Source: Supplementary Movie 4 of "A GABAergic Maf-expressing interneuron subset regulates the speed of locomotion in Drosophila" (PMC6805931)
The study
The authors map the neurons that express the Maf transcription factor TJ in the Drosophila nerve cord, then switch whole groups or subsets of them on or off in freely moving larvae and examine posture and crawling.

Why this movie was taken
It tests activation of the TJ neurons of the ventral nerve cord only, without those of the brain. The larva carries Tsh-LexA, LexAop>Stop>dTrpA1 and TJ-Flp, so the heat-activated channel TrpA1 is made only where Tsh-LexA and TJ-Flp overlap. An opening title card gives the genotype, "12h old L1" (first instar) and 23°C, the temperature at which TrpA1 is not activated; the paper's assay activates it at 31°C. Whether later cards mark the temperature change, and the temperature in the last frame, are not known from the frames supplied. Single view, greyscale, whole larva pale on a dark background; no fluorescent marker is described. No clock or scale bar is seen; frame interval and scale are not stated.

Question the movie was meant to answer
Does activating the TJ neurons of the nerve cord alone affect the larva's movement or body shape, and if so how?

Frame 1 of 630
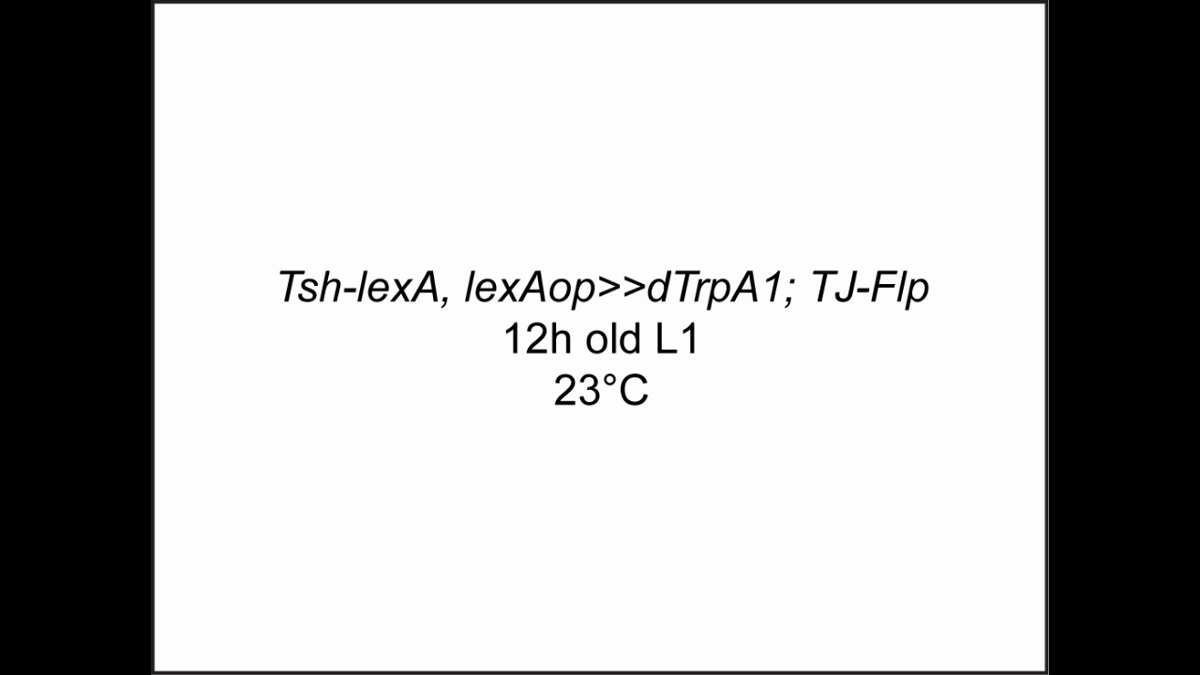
The system is the crawling circuit of a newly hatched Drosophila larva. In larvae generally, motor neurons in each segment of the ventral nerve cord drive the body-wall muscles, while excitatory and inhibitory interneurons set when each segment contracts, for how long, and in what order. Forward crawling is a wave of contraction that travels from tail to head, and posture depends on the balance of drive to dorsal, ventral and lateral muscles.

The experiment probes the TJ-expressing neurons of the cord. TJ-Flp cuts out the Stop cassette in TJ cells, and Tsh-LexA, active in the trunk segments of the cord, then drives dTrpA1. Only cells with both histories should make the channel, so the brain's TJ neurons are left out. Warming opens TrpA1, and the inflow of cations depolarises these neurons, whatever their own transmitter does downstream.

The opening card gives a 12-hour-old first instar at 23°C, so the channel should be essentially closed and the TJ neurons should fire only as their normal inputs dictate. This is the animal's own baseline, and ordinary peristaltic crawling is expected. No larva is in view yet, so neither its movement nor its posture can be judged.

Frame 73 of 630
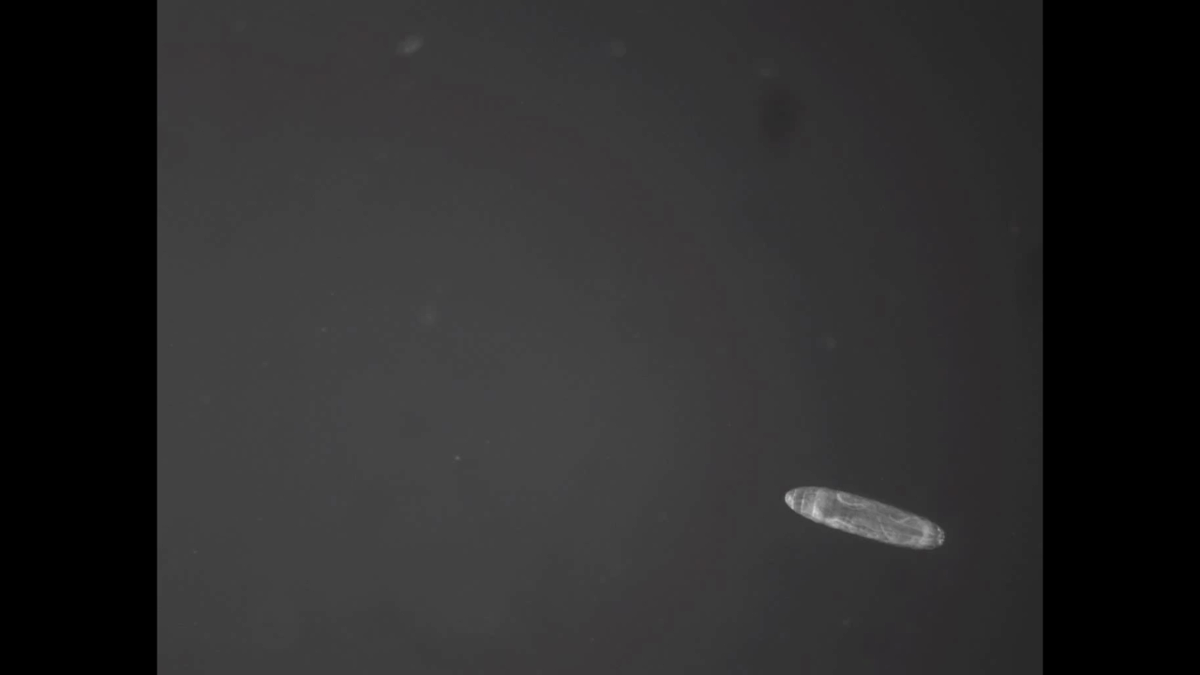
The larva now lies with its body axis straight and both ends tapering smoothly, so drive to the left and right body-wall muscles appears balanced. No bend, curl or general shortening is evident. This fits a nerve cord in which TrpA1 is still closed, assuming the 23°C card applies to this footage, with the TJ neurons firing only as the circuit recruits them.

The wavy pale lines running along the body are probably the air-filled tracheal trunks, which scatter light through the transparent cuticle. The brighter transverse band close to one end might be a group of segments shortening and folding the cuticle, as happens during a peristaltic wave, but it could equally be fixed anatomy. I cannot confidently tell head from tail here.

This is the first view of the animal, so it gives a baseline posture only. Crawling, its direction and its wave rate cannot be judged until the larva is seen again.

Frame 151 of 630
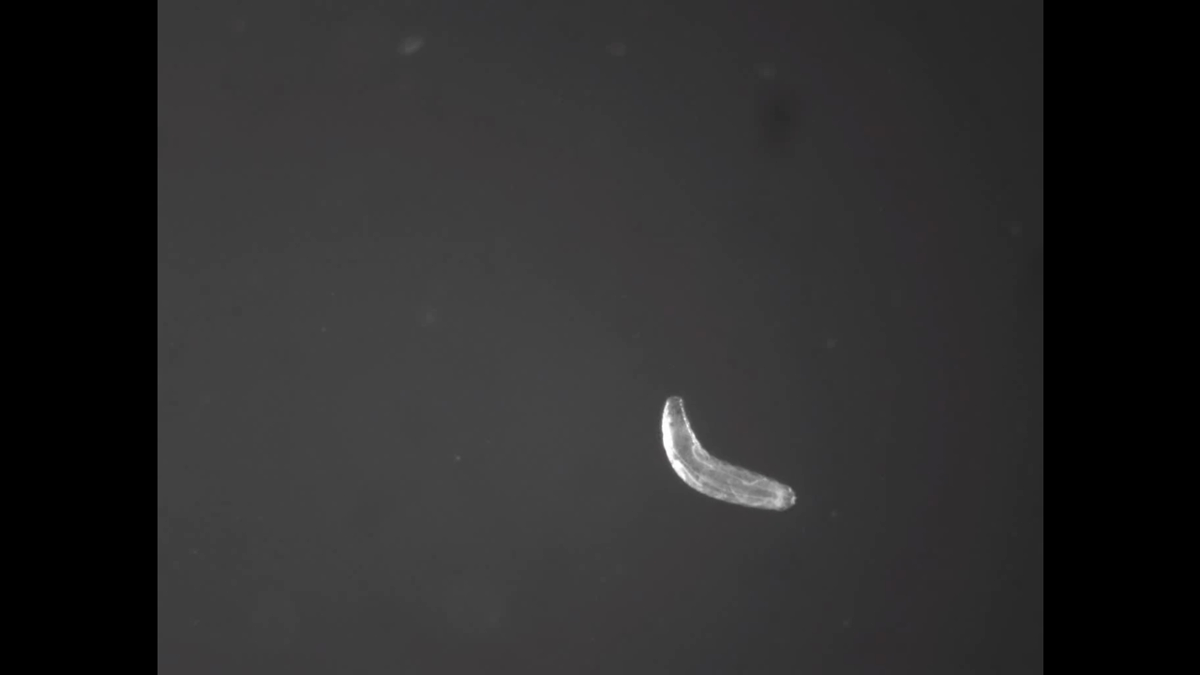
The larva crawls forward in four strides, then stops and turns, so its nerve cord is producing both main parts of larval exploration. The narrow end that leads is now identifiable as the head, and the small bright points at the trailing end are probably the posterior spiracles. The head lunges about every 17 frames, gaining roughly a quarter of a body length each time, and holds still between lunges while the tail draws up. This stepwise advance, nearly one body length in all, is the sign of repeated tail-to-head contraction waves.

After the fourth stride the head stays put for about ten frames, draws back and turns blunt, then swings and extends to one side within a few frames, bending the front half by about 60 degrees with the rear nearly in place. In other work such head sweeps come from asymmetric contraction of anterior segments (PMC3156121), which fits the shortened inner flank here. At 23°C this is ordinary behaviour; if warming had begun, an induced bend could not be excluded from a single posture.

The transverse band stays just behind the head throughout the crawl, so it is more likely fixed anatomy than a passing wave.

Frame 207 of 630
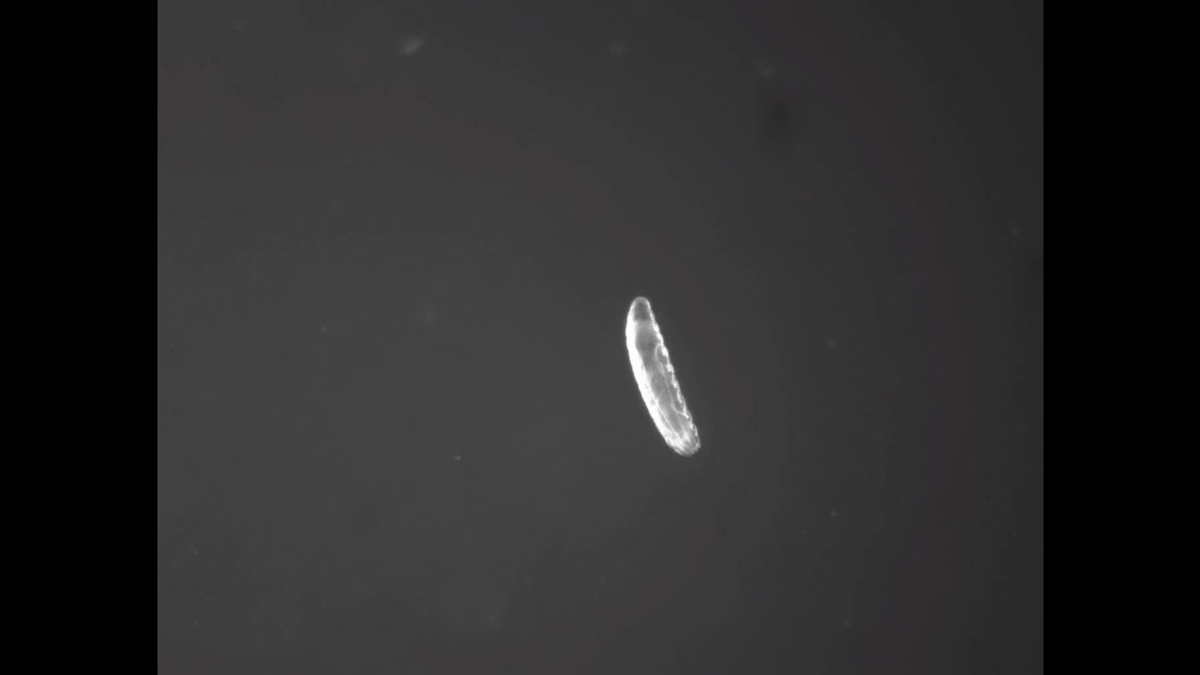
The larva comes out of its turn and crawls off on the new heading, so the bend was a transient steering movement. This weakens the possibility of an induced, sustained posture. The tail is first drawn in while the head waits, then two full strides follow and a third head lunge is just starting. The angle between front and rear falls from about 60 to about 15 degrees as the strong side-to-side imbalance in muscle drive fades. In other work, successive peristaltic waves push the rear segments into line with the head after a sweep (PMC3156121), which matches this stepwise straightening. Both ends advance by about two thirds of a body length.

Progress is stepwise: the head nearly stalls while the tail keeps coming, then it lunges forward about every 17 or 18 frames. The rear looks bunched and folded when the head is narrow and extended, and the front looks broader and the head blunter in the alternate phase. This fits repeated tail-to-head contraction waves at the rhythm seen before the turn.

Segmental excitation and relaxation therefore still seem properly ordered, as expected with TrpA1 closed at 23°C. That makes this useful baseline crawling, if the opening temperature still applies.

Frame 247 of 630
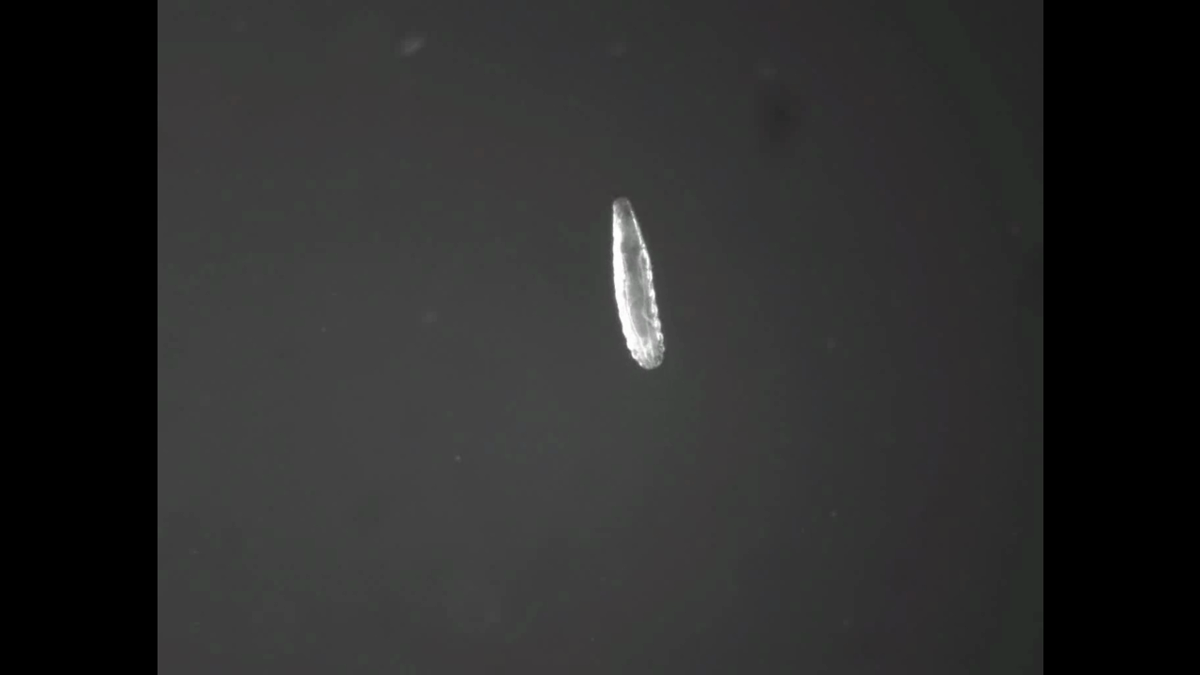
The larva keeps crawling forward in repeated peristaltic cycles, so its nerve cord is still alternating contraction and relaxation along the body. It covers about 0.6 of a body length in 40 frames, no slower than in the previous interval, and the curve left from the turn nearly disappears as left and right muscle drive evens out.

Its shape shows the alternation: when the rear is broad and folded at the segment borders, the head is narrow and stretched, and when the front is broad and blunt, the rear tapers and the animal nearly stalls. Three head lunges occur about 18 frames apart, the first already under way at the start and the last just finished at the end. Each carries the head about a fifth of a body length, so the stride is regular in both timing and size.

In other work, some inhibitory premotor interneurons of the cord act late in each segment's motor cycle, and forcing one class of them to fire slows or stops crawling (PMC4559423). If the TJ cells here act similarly, forced firing should slow or disrupt crawling; neither is evident, so TrpA1 is probably still closed.

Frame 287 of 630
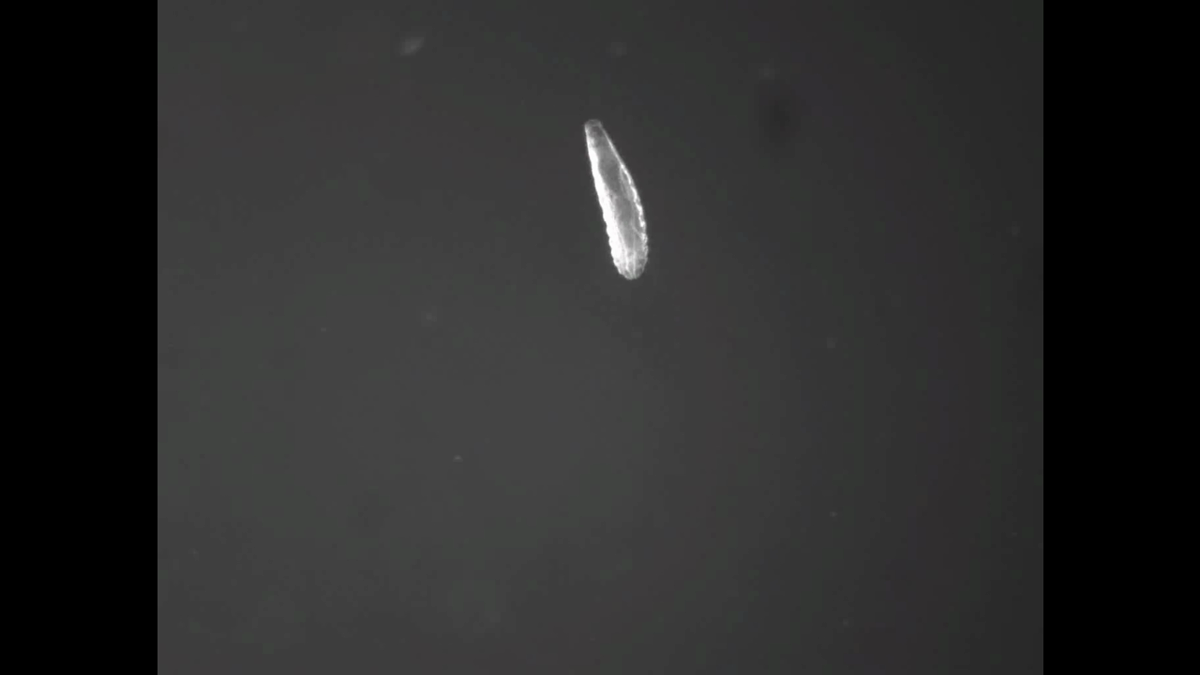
The larva completes two more forward strides, so its nerve cord is still coordinating segmental contraction and relaxation. The head is narrow and extended at the start, midpoint and end, and broader and blunter between. It almost stops while the tail draws up, then reaches ahead in two bursts about 18 frames apart. Each stride gains about a quarter of a body length.

The head also leans gently to one side from the first reach onward, and the rear begins to line up behind it, changing the heading by a few degrees. A small excess of longitudinal muscle drive on the inner flank of the front segments probably steers the animal without stopping the wave.

Overall progress is about half a body length, slightly less than before, but stride phase accounts for that because the rhythm is unchanged. The body shows no sustained shortening or fixed bend, so forced TJ-neuron firing is still not evident, consistent with TrpA1 remaining closed.

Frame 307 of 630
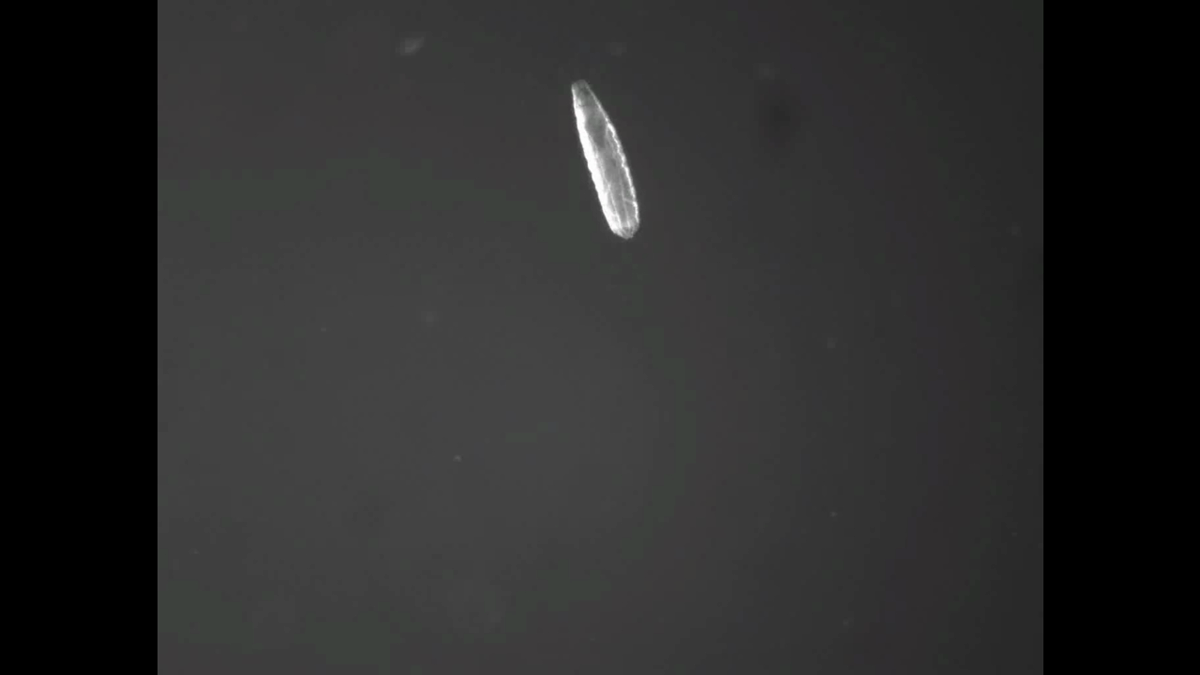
The larva makes one forward stride and starts the next, with its contraction wave now resolved well enough to follow. The rear begins broad and folded at the segment borders, then narrows as the thickening passes forward. The head stays planted and turns broad and blunt, then lunges by nearly a quarter of a body length within about four frames. The tail makes most of its own advance during that lunge. In other work, head and tail move together in a piston-like phase of the stride (PMC9199175), which probably explains this coupling.

The lunge ends about 18 frames after the previous one ended, the same interval as in earlier strides, so the wave generator keeps a steady rhythm. Afterwards the head holds still while the rear narrows again, as the next wave starts.

Orderly tail-to-head recruitment and full relaxation behind the wave give no sign of forced TJ-neuron firing. That fits closed TrpA1, although normal crawling alone cannot establish the temperature.

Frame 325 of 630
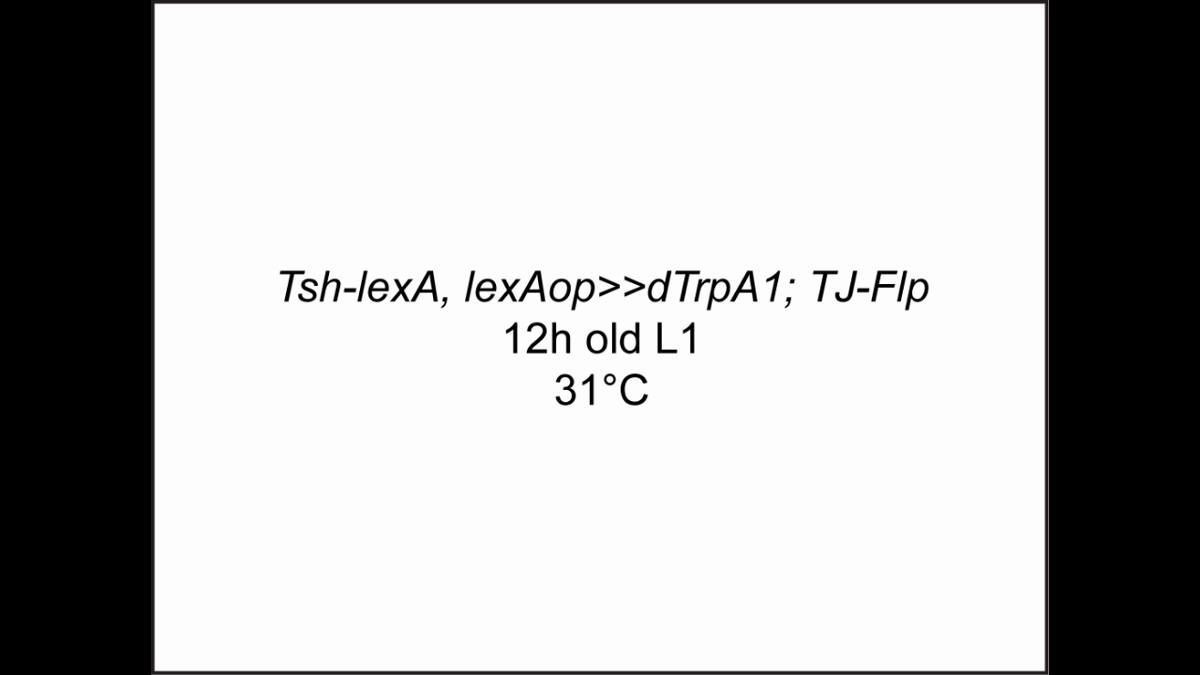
The TJ neurons of the nerve cord should now be driven directly. This second card gives the same genotype and age at 31°C, above the threshold of about 25°C at which TRPA1 opens in other work (PMC5772361), so cation inflow should hold these cells depolarised whatever their circuit input. The card also makes it very likely that all the crawling so far was the 23°C baseline, as assumed: ordered waves, full relaxation and turns that resolve. The larva seems to freeze just before the card, but the clip there holds one unchanging image, so this is not a motor arrest.

No larva is in view now, so no response can be reported yet. The outcome depends on which TJ cells dominate. Forced firing of inhibitory premotor cells would probably weaken or slow the waves, whereas net excitation of motor neurons could cause sustained shortening or a fixed bend.

Warmth alone usually makes larvae crawl faster, so slowing or an abnormal posture would be more telling than acceleration. The card does not say whether the same animal is used or how long it was warmed.

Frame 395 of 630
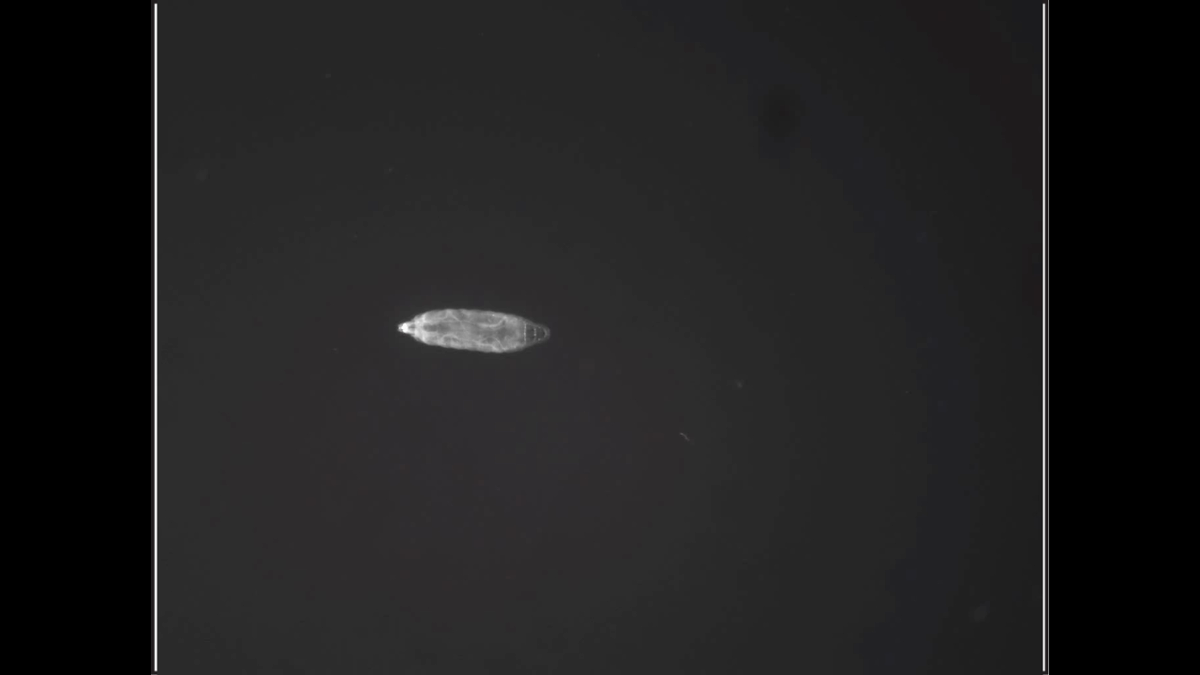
The larva at 31°C holds a short, stout and nearly straight posture, so forced firing of the cord's TJ neurons, if TrpA1 is now open, has not produced a sideways curl. It is about 8 percent shorter than the average during crawling, shorter than any straight posture in those strides, and slightly broader. The trunk narrows abruptly at both ends. The dimmer end carries three closely spaced transverse lines, probably denticle belts or borders of the thoracic segments, as the head did at 23°C; the bright pointed end resembles the earlier spiracles, so it is probably the tail. Wavy pale tracheae show through the trunk.

This shape could mean that motor drive is shortening many trunk segments together, as expected if the TJ cells net excite motor neurons. The outline covers about as much area as in the crawling larva, which fits shortening of a similar-sized animal, but a different and naturally stouter larva remains possible. A dorsal or ventral bend would also be hard to see in this view and would shorten the outline as well.

This single posture cannot show whether the waves have stopped.

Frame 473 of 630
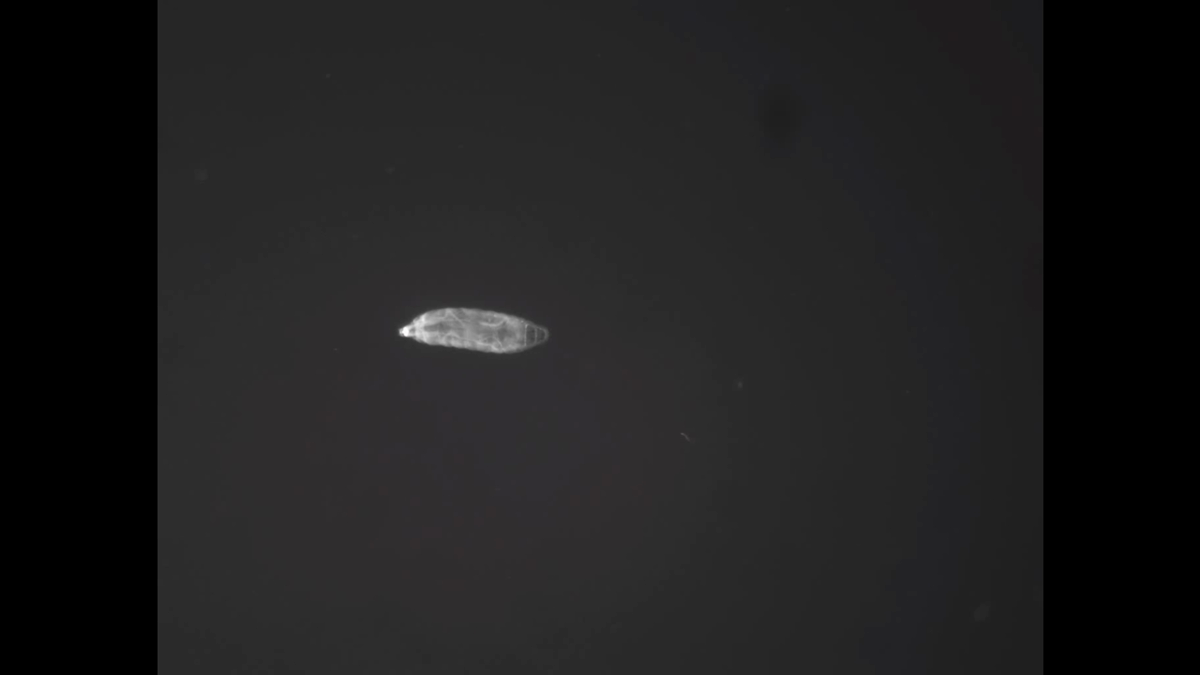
The larva has stopped crawling at 31°C. Over 78 frames, enough for about four of its earlier strides, neither end advances, the trunk keeps its length and width, and no twitch appears between frames. Its two tips drift very slowly to the same side relative to the trunk, by only 1 to 2 percent of body length. That is far too slow and small for a head sweep or stride, and is probably passive settling or a weak change in muscle tone.

Forced firing of the cord's TJ neurons is therefore probably blocking wave generation or propagation. Heat alone is an unlikely cause: in the paper's companion clip, a larva of the same age without TJ-Flp, although with a different LexA driver, keeps crawling at 31°C.

The stillness does not by itself show tonic contraction. Sustained motor drive to all segments could lock the stout body, but strong inhibition of motor neurons could also leave it still; in other work, activating one class of inhibitory premotor interneurons stops the waves and relaxes the whole body (PMC4559423). The unusually short body favours contraction. The nearly straight outline argues only against strongly lopsided left-right drive.

